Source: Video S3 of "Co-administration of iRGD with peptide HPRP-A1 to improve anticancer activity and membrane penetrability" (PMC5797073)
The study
The authors treat A549 human non-small cell lung cancer cells, grown as monolayers, as 3D spheroids and as tumours in nude mice, with the cationic peptide HPRP-A1, alone or together with iRGD, and compare the effects.

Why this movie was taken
It is one of four live uptake movies (two HPRP-A1 doses, each with or without iRGD). This one is 16 µM HPRP-A1 alone, by its caption; parts of the main text give other doses for this experiment. Living A549 monolayer cells, one panel, laser scanning confocal microscope. Blue: nuclei (Hoechst 33258). Green: FITC attached to HPRP-A1, so green shows where the labelled peptide is. Peptide medium was added by microsyringe after two scans. One image every 10 s for about 10 min; the file has 60 frames (the caption says 600 images). No clock or scale bar is visible in the first and last frames; the scale is not given.

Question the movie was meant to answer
Does the labelled peptide associate with or enter the cells after it is added, and if so when, where and in which cells?

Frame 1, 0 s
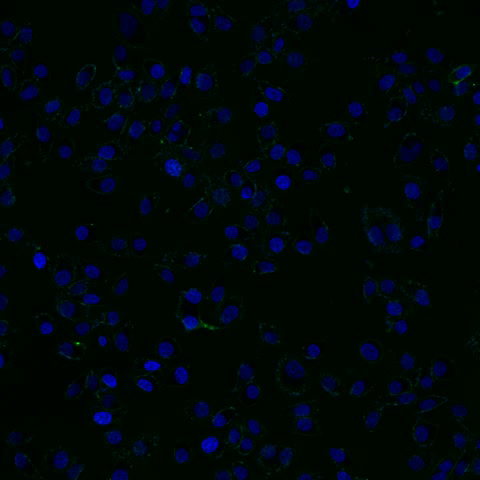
These are living A549 lung carcinoma cells, epithelial cells growing as a patchy, subconfluent monolayer with clusters separated by bare substrate. Each cell's plasma membrane is the barrier the experiment will test. HPRP-A1 is a short, cationic, amphipathic helical peptide. In other work such peptides are drawn to the anionic surface of tumour cells, where they insert among the lipids and can permeabilise the membrane; endocytosis is a second possible way in. In HeLa cells HPRP-A1 uptake did not fall at 4 °C and the peptide released LDH, so the authors favoured membrane damage over endocytosis [PMC4583266]. FITC on the peptide should show whether it stays at the surface, fills the cytoplasm or reaches the nucleus, and whether all cells take it up together.

By the stated protocol, the peptide has not yet been added. Hoechst marks mostly smooth, oval nuclei, a few of them brighter or more compact, but because it also enters intact cells, it does not by itself prove viability. Most cytoplasm is dark in the FITC channel. The faint, speckled outline of many cells is probably autofluorescence with some Hoechst spill-over, since cells in the two half-dose movies of the study show the same before any uptake. A few cells have distinctly brighter patches at their edges or in a process between neighbours, and the medium carries a weak haze, so some labelled peptide has probably already reached the dish. Time zero is therefore not a clean baseline, and later uptake must be judged cell by cell.

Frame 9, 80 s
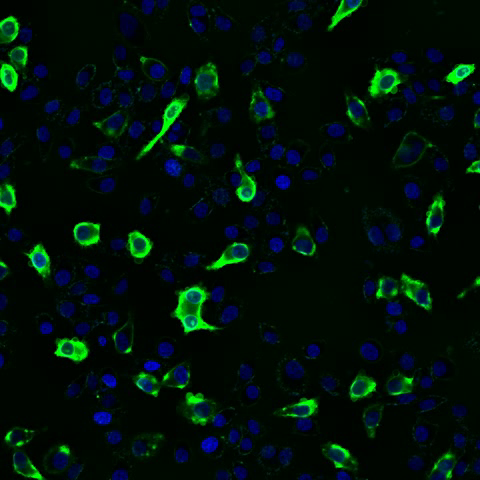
The peptide is now loading into a subset of A549 cells, in a consistent order. Signal first lines the cell margin, from 10-20 s in the earliest cells, and then fills the cytoplasm within roughly 20-40 s. The cells that had bright edge patches at 0 s are among the first. About 40 of some 180 cells have left baseline by 80 s. Diffuse filling this fast, rather than scattered puncta, favours entry across a disrupted plasma membrane over endocytosis, though no leak dye confirms this.

The medium shows where the peptide comes from. Its faint signal rises until about 40 s as peptide arrives, then falls, and it is weakest around loaded cells and strongest over bare areas far from them. Loaded cells therefore act as sinks that draw free peptide out of the fluid around them faster than diffusion and mixing replace it.

Several loaded cells bulge rounded blebs by 60-80 s, probably where membrane detaches from the actin cortex. In the earliest, peptide outlines the nucleus and a spot appears inside it, perhaps a nucleolus, whose RNA could bind a cationic peptide.

Loading is staggered: many cells remain near baseline beside bright neighbours. Membrane charge, cell state or a local binding threshold could explain this.

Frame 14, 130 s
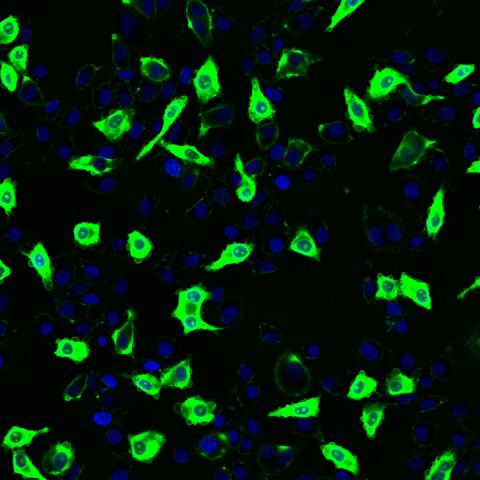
Peptide loading spreads to more A549 cells, while cells already loading fill to the display's limit, so further accumulation in them can no longer be judged. At least eight formerly near-baseline cells now carry a peptide-lined margin or faint cytoplasm, including a binucleate cell. They are scattered among cells that stay dark, so this looks like cell-by-cell failure of resistance rather than a wave.

The loaded cells are also draining the medium. By about 110 s its faint signal has dropped a little over 40% from its peak at 40 s, while the outlines of dark cells keep their brightness, so this is loss of free peptide rather than a dimmer image. The remaining cells probably face a weaker dose than the first ones did.

Entry can start locally: one spindle cell held peptide at one pole at 80 s, and the signal reached its other end by about 110 s. This suggests a confined breach followed by spread through the cytoplasm.

The nucleus follows later. Many filled cells now show a peptide-lined nuclear edge and one or two bright intranuclear spots, strengthening the nucleolus reading. A peptide this small could probably diffuse through nuclear pores and bind RNA.

Blebs enlarge on several loaded cells; some are dimmer than the cell body, probably because they contain fluid with few peptide-binding structures.

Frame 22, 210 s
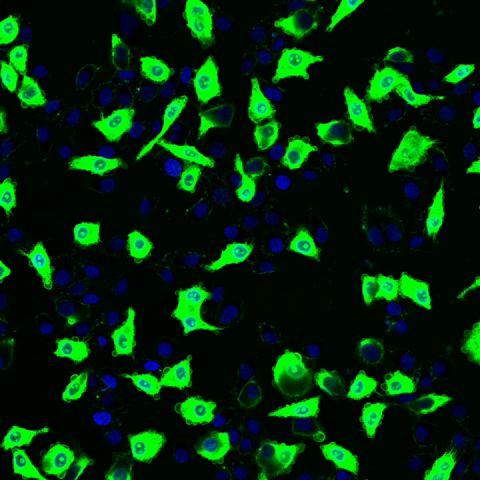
The A549 cells that had only bound peptide at their margins are now mostly losing the barrier, while another set starts to load. Most cells lined at 130 s, including the binucleate one, are filled by 210 s, and roughly ten previously near-baseline cells carry peptide. A few lined cells have barely advanced, so surface binding does not by itself commit a cell to rapid filling; a threshold of bound peptide or membrane repair could explain the delay.

Several cells fill from one end, and that gradient persists for tens of seconds. A free peptide this small should cross a cell in seconds, so it is probably being captured by membranes and RNA near the entry site.

In one well-resolved cell, blebs appear by 160-170 s while its nucleus is still dark, so cortical damage precedes nuclear entry. Many dark cells lie beside filled ones, arguing against peptide passing efficiently between neighbours.

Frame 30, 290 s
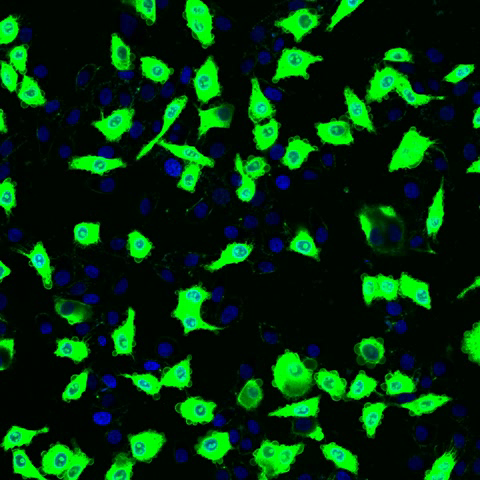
Recruitment of A549 cells is slowing, and most of the change now comes from already marked cells completing their loading. Nearly every cell that brightens had a peptide-lined margin, patch or partial fill at 210 s, whereas only a few, such as one with a newly marked process, start from near baseline. The many dark cells mostly stay dark. They may be more resistant, or the peptide already taken up by their neighbours may have lowered the dose they face; the medium signal dropped early and has since been almost steady, so both remain possible. In E. coli, cells that absorb the antimicrobial peptide LL37 protect the rest in this way [PMC6298785].

The cells that had lingered with only a lined margin now fill, including one lined since about 90 s. Surface binding can thus precede bulk entry by well over a minute, probably while bound peptide builds up or repair is overcome.

A large cell with two nuclei shows local entry: peptide builds up at a patch on one side from about 210 s, then spreads faintly through the cytoplasm while both nuclei remain dark. Another cell still has a dim nuclear end well over a minute after its other end filled, supporting capture near the entry site.

A rounded cell grows a ring of peptide-rimmed blebs by 250 s, while its nucleus lags behind its cytoplasm. Loaded cells stay bright and attached, so retained peptide is probably bound.

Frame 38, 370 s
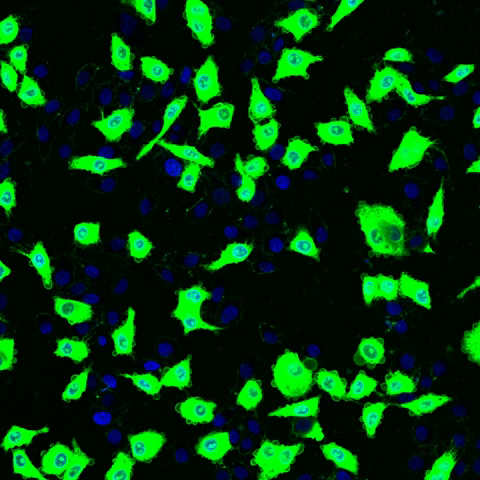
Recruitment of new A549 cells has nearly stopped, while cells already breached finish loading. The dark cells remain near baseline, apart from stronger peptide signal at the tip of an already marked process. The large binucleate cell gains so much peptide that some must still be available, which excludes complete depletion but not a free level too low to breach the remaining cells; greater resistance in those cells is the other explanation.

This cell also tests the capture idea. Peptide advances across its cytoplasm over tens of seconds; the nucleus nearer the entry side shows internal spots by about 320 s, whereas the farther one begins to gain signal only around 360 s. Nuclear entry therefore seems to follow local peptide arrival, as expected if binding sites fill progressively. Blebs appear first along the loaded side, suggesting local cortical damage.

The rounded cell's nucleus shows a clear bright spot by 300-310 s, and one of its blebs swells at about 320 s. The cell with the dim nuclear end also completes its loading, its nucleus gaining a bright spot by about 330 s. Its dim blebs have enlarged or fused into one dome at 350 s, and by 360 s this has given way to a flat, peptide-filled edge. A change within one 10 s interval probably means that the bleb burst or sank back as the barrier there failed, though which cannot be told.

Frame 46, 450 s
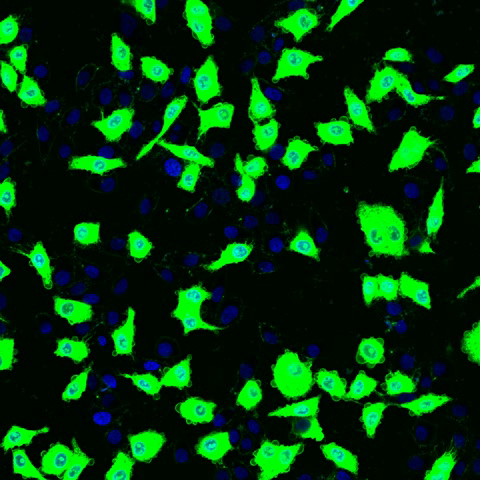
The A549 population is almost static, with no new cells clearly recruited from baseline, so activity is confined to late loading and membrane failure. The large binucleate cell completes its sequence: peptide fills the cytoplasm around the far nucleus and marks spots inside it by about 390-400 s, supporting progressive filling from the entry side. Two partly loaded cells also advance. In one, peptide spreads from the bright process tip toward the body; in the other, it extends from one side around a nucleus that is still mostly dark. Some peptide is therefore still available, so the dark cells are not simply without supply, although the dose they face may be lower than it was early on.

More blebs fail. The large round cell's dim, peptide-rimmed bleb is intact at 400 s but reduced to small remnants at its base by 410 s. Collapse this abrupt probably means rupture, since actomyosin-driven retraction is usually slower, although movement out of the focal plane is possible. The ringed cell's largest bleb also shrinks by about 440 s. Both cell bodies stay bright, consistent with bound peptide.

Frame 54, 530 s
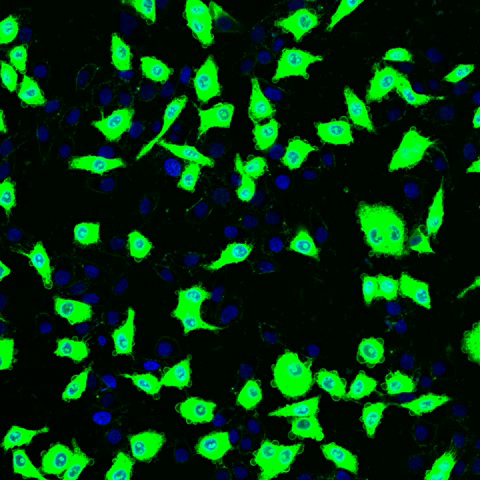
At least one dark A549 cell now starts to yield, so a near-baseline signal minutes after dosing does not mean permanent resistance. This cell, beside a long-filled pair at the edge of the field, shows peptide from about 470-480 s. By 530 s the signal is strongest along the side facing the pair and only faint around its nucleus. Late failure suggests that enough peptide is still available and that cells differ in how long they tolerate it. Transfer from the pair is possible but unlikely, since other dark cells still lie beside filled ones.

The two partly loaded cells continue. In one, the nucleus shows internal signal by about 470-490 s and is clearly loaded by 530 s, after its surrounding cytoplasm. In the other, beside the large binucleate cell, peptide moves from the process into the body and encloses a still mostly dark nucleus, repeating the cytoplasm-first order. This cell raises a thin-walled bleb near its far end by about 510-520 s, again before the nucleus loads.

The ringed cell keeps prominent blebs despite the earlier shrinkage, so losing one bleb did not end its surface swelling. Most other cells are unchanged.

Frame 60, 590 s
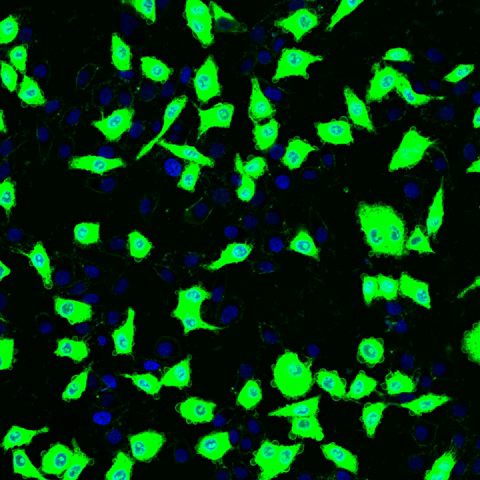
A few A549 cells are still losing the barrier ten minutes into the recording, while most have settled into either a loaded or a near-baseline state. The late cell beside the filled pair now carries more peptide along its margin and out into its far process, where small blebs form by about 580-590 s, though its nucleus is still mostly dark. Near the middle of the field, a second formerly dark cell gains a faint cytoplasmic haze, strongest at one end, around an unmarked nucleus, probably an early breach. Both argue against complete peptide depletion and support differing tolerance.

The cell beside the large binucleate one completes its sequence: its nucleus, mostly dark at 530 s, shows internal signal by 550-590 s, after the cytoplasm filled.

Many cells that never loaded keep only the faint outline they had at the start, so they show no sign of stable surface binding without entry; in this recording a newly formed peptide rim has usually been a step toward filling.

Loaded cells keep their peptide, blebs and attachment, consistent with bound peptide in damaged cells. Whether they are dead cannot be told without a viability marker.

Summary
HPRP-A1, a cationic amphipathic peptide, breached the membrane of a subset of A549 cells. At 0 s a few cells already had bright edge patches, and those became loaded. From 10-20 s, peptide lined cell margins and then filled the cytoplasm, typically within 20-40 s in early cells but in about 70 s in cells that started after 130 s. Rapid diffuse filling favours passage through a disrupted membrane over endocytosis, as reported for this peptide in HeLa cells [PMC4583266]. Nuclei generally loaded about 10-20 s after the cytoplasm, with bright internal spots that are probably nucleoli.

The loaded cells drained the medium: its faint signal peaked at about 40 s, fell a little over 40% by 110 s, and was lowest around loaded cells. Blebs appeared from 60-80 s, probably as membrane detached from the cortex; single blebs vanished between 350 and 360 s and between 400 and 410 s. Recruitment was strong to about 210 s, slowed by 290 s and nearly stopped by 370 s. A large binucleate cell loaded from one side from about 210 s, its near nucleus showing spots by 320 s and its far nucleus by 390-400 s. Rare late breaches from about 470 s show some peptide remained available. By 590 s about 43% of cells were loaded (76 of 178 nuclei counted) and the rest were mostly near baseline.

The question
The movie largely answers it. Labelled peptide clearly associates with and enters many cells: none is filled at 0 s, 41 of the 178 are at 130 s, 70 at 290 s, 74 at 450 s and 76 at 590 s. It reaches the margin, cytoplasm and then nucleus, in scattered cells rather than as a wave. Dose matters: in the matching movie captioned 8 µM, only about 4% of cells loaded in the same time.

The exact delay is uncertain because labelled peptide is probably already present at 0 s, although the protocol places its addition later. Saturation hides final amounts, and neither the route nor death is tested.

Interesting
1. Neighbouring cells differ sharply, and some fail only after minutes. Intrinsic tolerance and falling supply may both contribute: early cells soak up peptide, later ones fill more slowly, and recruitment then fades. In E. coli, cells that absorb LL37 spare the others this way [PMC6298785]. Loaded cells here had slightly fewer close neighbours than spared ones (3.5 against 4.3), a trend repeated in the 16 µM plus iRGD movie, so crowding may protect. The depletion is clear; its share in survival is not. Replenishing peptide by perfusion would separate supply from tolerance, and Annexin V or a cell-cycle reporter imaged before dosing could test predictors.

2. Peptide spreads from one side over tens of seconds, and in the binucleate cell it reaches the two nuclei in turn. Capture by membranes and RNA near a local breach could explain this; slow continuing influx could too. I am moderately confident in local entry, less so in capture. Photobleaching recovery, with a co-added leak dye and free FITC control, would separate them.

3. Intranuclear spots suggest nucleolar RNA binding, which might affect ribosome production or merely follow membrane failure. Poly-PR peptides reach nucleoli by binding RNA and block translation, but other arginine-rich peptides tested beside them did not [PMC6109075], so charge alone need not be enough. I am fairly confident of the spots, not of their identity or effect. A nucleolar marker, RNase treatment of permeabilised cells and a nascent-RNA assay would test this.

